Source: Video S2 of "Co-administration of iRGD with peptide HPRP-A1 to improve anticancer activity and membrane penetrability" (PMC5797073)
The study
The authors give HPRP-A1, a membrane-active cationic anticancer peptide, with or without iRGD, a tumour-homing peptide that binds αv integrins and neuropilin-1, and test what the combination does in cultured cells, 3D cell spheroids and mouse tumours.

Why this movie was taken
It is one of four live recordings comparing two HPRP-A1 doses, each with and without iRGD. Here A549 human lung cancer cells (monolayer, glass-bottomed dish) receive 8 µM FITC-labelled HPRP-A1 plus 64 µM iRGD (no label reported). Peptide medium is added by microsyringe after the first two scans. Blue: nuclei (Hoechst 33258). Green: FITC-HPRP-A1. Single confocal view, one image per 10 s for about 10 min; the file has 60 frames (the legend says 600 images). No clock or scale bar is visible. The results text gives the dose inconsistently (4 or 8 µM); the video legend says 8 µM.

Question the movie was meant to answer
Does the labelled peptide become associated with the cells after it is added with iRGD, and if so when, where and in how many cells?

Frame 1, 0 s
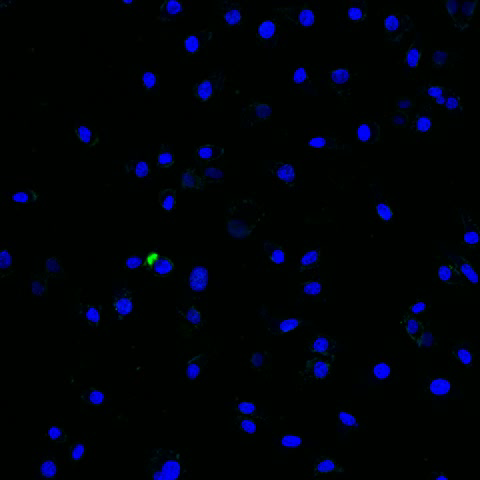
These A549 lung carcinoma cells grow attached to glass, each bounded by a plasma membrane that normally keeps large charged molecules out. Cancer cell membranes often expose extra negative charge, such as phosphatidylserine and sialylated glycans, which attracts cationic peptides. HPRP-A1 is known to fold into an amphipathic helix on such surfaces, where it can insert, disrupt the bilayer or cross it. iRGD binds αv integrins; after proteolytic cleavage, its exposed C-terminal motif can engage neuropilin-1 and trigger endocytic uptake. The experiment asks whether FITC-HPRP-A1 joins the cells when iRGD is present, and how fast. Binding, pore entry and endocytosis may differ in timing and location.

The cells are now at baseline, before the peptide medium arrives. They are sparsely spread, and Hoechst fills mostly smooth, oval nuclei without widespread condensation or fragmentation; the few dim ones probably lie off the focal plane. Hoechst enters living cells, so it does not prove their membranes are intact. Faint perinuclear specks in the FITC channel are probably autofluorescence from flavins or lysosomes, or Hoechst bleed-through. One intense patch beside a nucleus predates dosing, so it cannot count as uptake from this addition; it may be autofluorescent debris or a dying cell.

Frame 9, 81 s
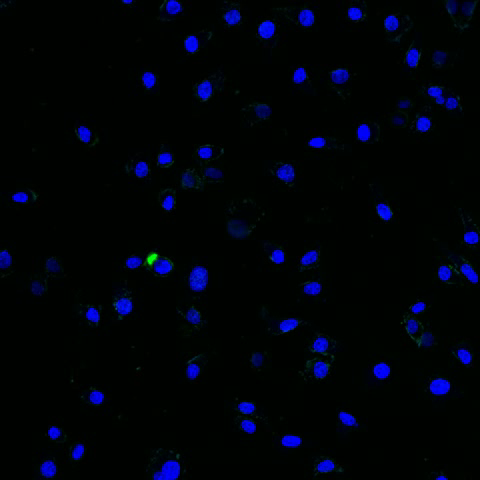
The A549 cells probably begin to bind a little FITC-HPRP-A1 over these 81 s, but none has taken it up in bulk. The faint perinuclear and marginal specks stay in place and brighten slowly and steadily in almost every cell, by about a fifth. Hoechst signal and the intense patch hold almost steady, so a change of focus is unlikely. Thin surface binding is the likeliest reading, although signal this weak cannot distinguish membrane from internal vesicles. No cell gains a filled cytoplasm or a stained nucleus, and nuclei keep their positions, outlines and Hoechst texture, so there is no sign of gross lysis or nuclear collapse.

By the stated protocol, peptide should have been added about a minute ago, yet the medium between cells is still dark. Free FITC-HPRP-A1 may be too dilute to show at this gain until membranes concentrate it, or most of it may not yet have diffused from the injection site to this field. This lag therefore cannot yet be read as membrane resistance or as slow iRGD-driven endocytosis.

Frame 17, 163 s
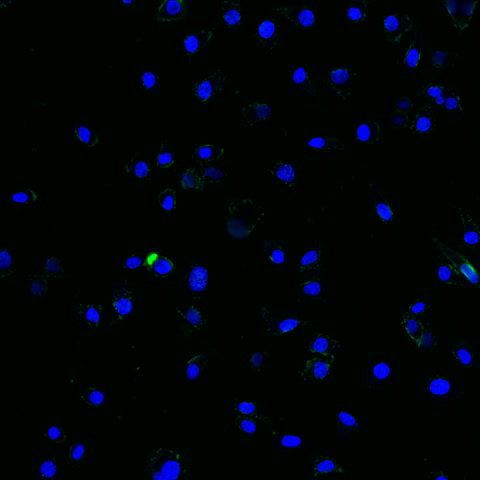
FITC-HPRP-A1 has now begun to load individual A549 cells. In an elongated cell cut by the edge of the field, new signal appears over and beside the nucleus between about 122 and 142 s, before its process is labelled. By 163 s peptide outlines that nucleus brightly, while the process is only starting to show. A second cell, at another edge, gains a weaker labelled outline and cytoplasm from about 153 s. Elsewhere, specks and cell margins continue their slow rise in nearly all cells, which suggests widespread weak surface binding.

The medium stays dark, so these cells are concentrating the peptide. Loading that climbs several-fold within about 40 s fits a local breach in the membrane better than gradual vesicle-by-vesicle endocytosis, and in HeLa cells HPRP-A1 uptake was about the same at 4 °C as at 37 °C (PMC4583266). The signal over the nucleus may mean nuclear entry or just peptide in the membrane and cytoplasm above or below it; the breach probably lies near the nucleus or outside the view. The nucleus keeps its outline, so collapse has not accompanied loading. Why these two cells lead is unclear: probably membrane charge, prior damage or local peptide supply.

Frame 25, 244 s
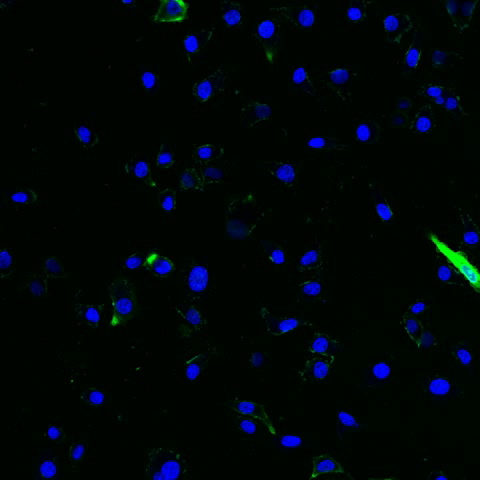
FITC-HPRP-A1 is now flooding the first A549 cell while starting on several others, so loading is asynchronous from cell to cell. The elongated cell goes from a labelled nuclear margin and faint process to a filled, near-saturated body in about 80 s, with the process filling mostly between 183 and 214 s. Around 193–203 s a round, thin-rimmed bleb swells from its side and then shrinks as the body fills; smaller ones follow. This suggests membrane detaching from the cortex, as happens with permeabilisation and ion or water influx. Peptide now marks its nuclear rim and patches inside, which favours nuclear entry, perhaps with binding to nucleoli; the nucleus has not collapsed.

The second cell brightens strongly, and about six more gain signal between roughly 193 and 244 s, most of them first at a process tip or margin; two are still just single edge spots. Peptide probably accumulates or breaches the membrane locally there before spreading. Most cells show little change beyond the faint binding seen earlier, including the leader's immediate neighbour, so local peptide supply alone is an unlikely explanation; membrane differences are more plausible. Endocytosis may contribute, but this filling looks more like permeabilisation.

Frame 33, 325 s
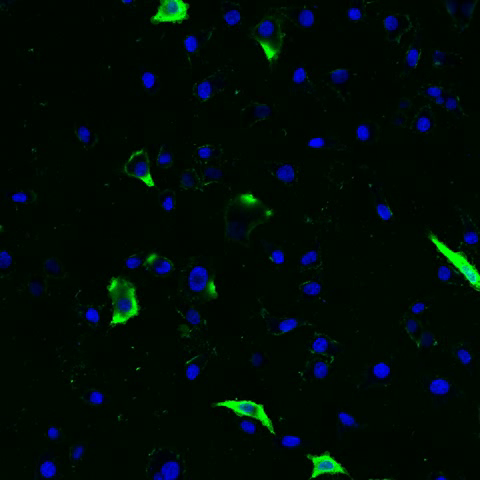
The A549 cells are now loading FITC-HPRP-A1 in two steps: it builds up slowly at one edge, then floods the cell body. In a spindle-shaped cell with a close unlabelled neighbour, peptide first marks a process tip and margin, outlines the cell by about 285 s, then fills the cytoplasm mostly between 295 and 315 s. A broad cell follows a similar course. This acceleration fits peptide accumulating at a membrane site until the bilayer fails, after which internal membranes, proteins and nucleic acids probably soak it up.

Nuclear labelling lags: some filled cells carry peptide over the nucleus, while the broad cell's nucleus remains comparatively dark. About nine cells are now clearly labelled; the main new recruit is a large-nucleus cell whose peripheral spot appears near 275 s and spreads. Most others, including the spindle cell's close neighbour, stay nearly unlabelled, strengthening the case for cell-to-cell membrane differences.

From about 244 s to 325 s nuclei dim by roughly a quarter even in cells without peptide, the pre-dose patch halves, and specks appear on the bare glass. The focal plane has probably dropped toward the glass, so neither the dimmer Hoechst nor the fading patch should be read as DNA loss or release. The medium also brightens slightly, from peptide arriving, peptide on the glass or the focus change.

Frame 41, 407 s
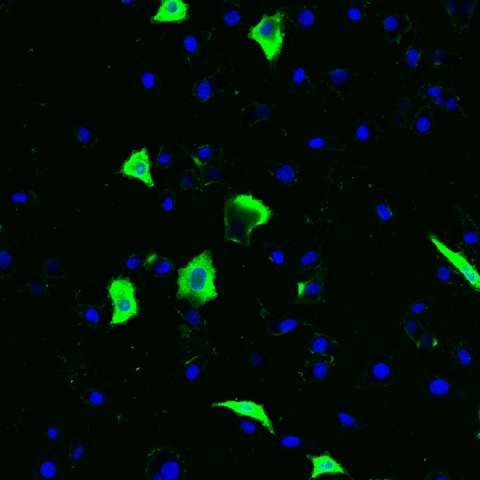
FITC-HPRP-A1 now spreads through cells already breached, and entry reaches their nuclei. In the large-nucleus cell, peptide stays near its peripheral spot until about 356 s, passes around the nucleus by 376 s and fills the cytoplasm by 397 s. Free peptide should cross a cell in seconds, so this slow front probably reflects capture by internal membranes, proteins and RNA as it advances. The central cell fills more slowly, from two edge sites that merge, its nucleus and far interior still dark.

The triangular cell goes from rim to flooded within about 40 s, and peptide then marks its nuclear rim and an internal spot, possibly a nucleolus. The broad cell's formerly dark nucleus now looks similar, so nuclear labelling was delayed, not blocked. Loaded cells develop knobbly, blebbed margins, consistent with membrane–cortex detachment, but nuclei have not collapsed.

Recruitment continues, each time from a small site: one cell with a wedge-shaped focus starts at an edge spot near 346–356 s, one in a tight cluster gains an edge spot that keeps growing after about 356 s, and the cell beside the central one is labelled along its process by 407 s. Most cells remain unfilled.

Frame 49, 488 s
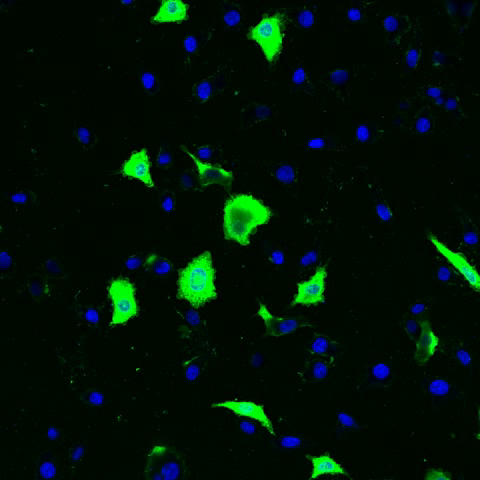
FITC-HPRP-A1 keeps entering A549 cells from small edge sites, and sites set up earlier now expand. The cell just above the central one loads from its process along the near margin and is largely outlined by 488 s. The focus on the clustered cell, already present in the last interval, spreads across that cell from about 437 s. Three others start: a spindle cell at a process tip from about 417–427 s, a very large cell at its margin from about 437 s, and a cell cut by the edge of the field from about 437 s. About fifteen cells are now clearly or partly labelled, still a minority.

The central cell suggests that membrane failure is not confined to the first entry site. Around 437–458 s, thin-rimmed, dim blebs swell from its unfilled side, then become smaller as peptide fills that side. Water and ion influx probably detach membrane from cortex ahead of the captured peptide. The cell with the wedge-shaped focus floods by 478 s, and its nucleus labels last. The broad cell's nucleus gains internal peptide but keeps its outline, consistent with leaky membranes rather than nuclear collapse.

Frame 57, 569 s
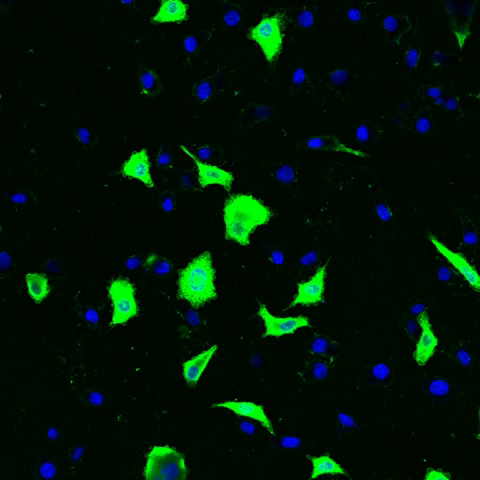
HPRP-A1 entry is still spreading at about 570 s, as primed A549 cells flood and new ones start. The lower spindle cell, first marked at a process tip, fills through its cytoplasm by about 529 s, and its nucleus labels only later. The narrow cell with a streak beside its nucleus shows the order well: its far process is outlined by 519–539 s, and its interior fills mostly by 559 s. Peptide probably spreads along the membrane before a wider breach opens. A small cell at the margin of the field goes from focus to filled body, its nucleus still relatively dark.

Two new cells start at process tips around 519–529 s, and another gains a faint rim by 559 s. Thin processes may be vulnerable because they have much membrane for little volume.

About twenty cells are now clearly or partly labelled, a little over a quarter of the roughly 70 in view, with no plateau. Unfilled cells beside flooded ones still point to differing membrane susceptibility. The pattern favours permeabilisation; it cannot by itself show what iRGD adds.

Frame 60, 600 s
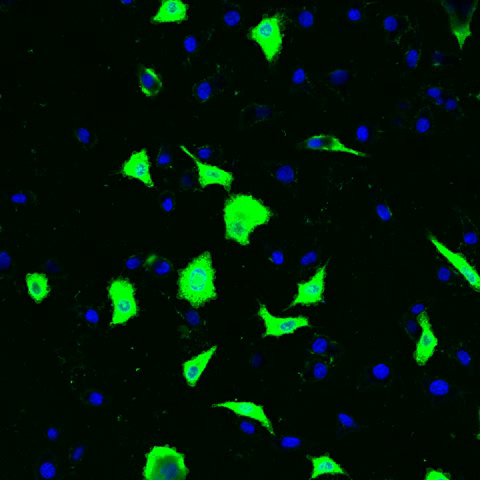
HPRP-A1 is still advancing through cells already breached when the recording ends, with no clear new recruit in these last 30 s. In the small cell that had only a faint rim, peptide concentrates at two opposite margins from about 580 s and joins along one side by 600 s, while small blebs form at its edge, suggesting more than one binding or entry site. In the spindle cell and the cell at a corner of the field, it spreads from the process tip along the body's margins. The small cell's nucleus and part of its interior remain dark, so its peptide is probably still held at membrane and cortex; the spindle cell's nucleus is just gaining signal. The very large cell fills further inward.

Overall, bulk loading begins around 122–142 s and reaches about twenty of roughly 70 cells, usually edge first, then cytoplasm, then nucleus; the first cell, labelled early at its nucleus, is the clear exception. Flooded cells keep their label and nuclear outlines, suggesting retention on internal binding sites. Permeabilisation fits best. In the companion recording without iRGD, at the same dose, only about nine of roughly 175 cells load in the same time, but with similar edge foci, flooding and blebs. That route therefore does not need iRGD, and a boost by iRGD is suggested but not proved by one field each. Death remains untested here.

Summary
A549 plasma membranes normally exclude large charged molecules. HPRP-A1 is known from other work to bind negatively charged membranes as an amphipathic helix and disrupt them; in HeLa cells its uptake was about the same at 4 °C as at 37 °C (PMC4583266). iRGD can promote endocytic uptake. Here faint specks brighten slowly in nearly all cells from the start, probably weak surface binding, but no cell fills through 81 s. FITC-HPRP-A1 first loads one elongated cell at about 122–142 s and a second from 153 s, while the medium stays dark, so cells concentrate the peptide. About nine cells are labelled by 325 s, fifteen by 488 s and twenty by 600 s.

In most loading cells, peptide gathers at a process tip or margin, then fills the cytoplasm, often within 20–80 s, and reaches the nucleus last; the first cell instead shows signal early at its nucleus. Blebs suggest that membrane detaches from the cortex. Flooded cells keep their label and nuclear outlines, so peptide is probably captured by internal membranes, proteins and nucleic acids. This favours local membrane failure over vesicle-by-vesicle endocytosis, although the peptide's route was not measured directly.

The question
Yes: after the stated addition, labelled peptide becomes associated with cells, and the movie shows this clearly. Only weak speckled signal rises by 81 s; bulk loading starts near 122–142 s, shows in two cells at 163 s, and spreads through 325, 488 and 600 s. It reaches about twenty of roughly 70 cells, a little over a quarter, without a plateau. Peptide usually appears at edges, then cytoplasm, and in many cells over or in the nucleus; one focal plane, which shifts around 244–325 s, leaves some nuclear signal ambiguous. The bright patch present at 0 s is excluded.

The companion movie at the same dose without iRGD shows about nine of roughly 175 cells loading in 600 s, with similar edge foci, flooding and blebs. HPRP-A1 can therefore enter this way alone. The higher fraction here fits a boost from iRGD, but there is one field each, and this field is less than half as crowded, which may leave more peptide per cell. Both 16 µM movies already show many labelled cells by 81 s, ending near 44% without and 51% with iRGD, so dose matters more visibly than iRGD. Cell death is unanswered without a viability marker.

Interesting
1. Several cells load first at a process tip or margin (325, 488 s), also without iRGD. These sites may have more exposed negative charge or less capacity for membrane repair. The pattern is clear; the cause is a guess. In *Candida*, the peptide histatin-5 and propidium iodide enter together at one restricted site (PMC2568956), so a similar local breach is plausible. Image annexin V, propidium iodide and FITC-HPRP-A1 together, varying calcium to test repair.

2. Flooded cells sit beside unfilled ones through 600 s, although nearly all gain faint speckled signal early. Weak binding is therefore probably not enough; membrane failure may decide. Susceptibility may depend on cell-cycle stage, surface charge or earlier stress. I am confident of the heterogeneity, but not of its source; some local difference in supply remains possible. Track cell-cycle reporters and surface phosphatidylserine before dosing, and record for longer.

3. Peptide advances slowly across large cells, and nuclei label late; dim blebs swell ahead of it in the central cell (about 437–458 s). Internal binding may slow peptide while water and ions spread faster. This is moderately supported. Add an inert dextran, propidium iodide and a calcium reporter, and measure FITC-HPRP-A1 recovery after photobleaching.

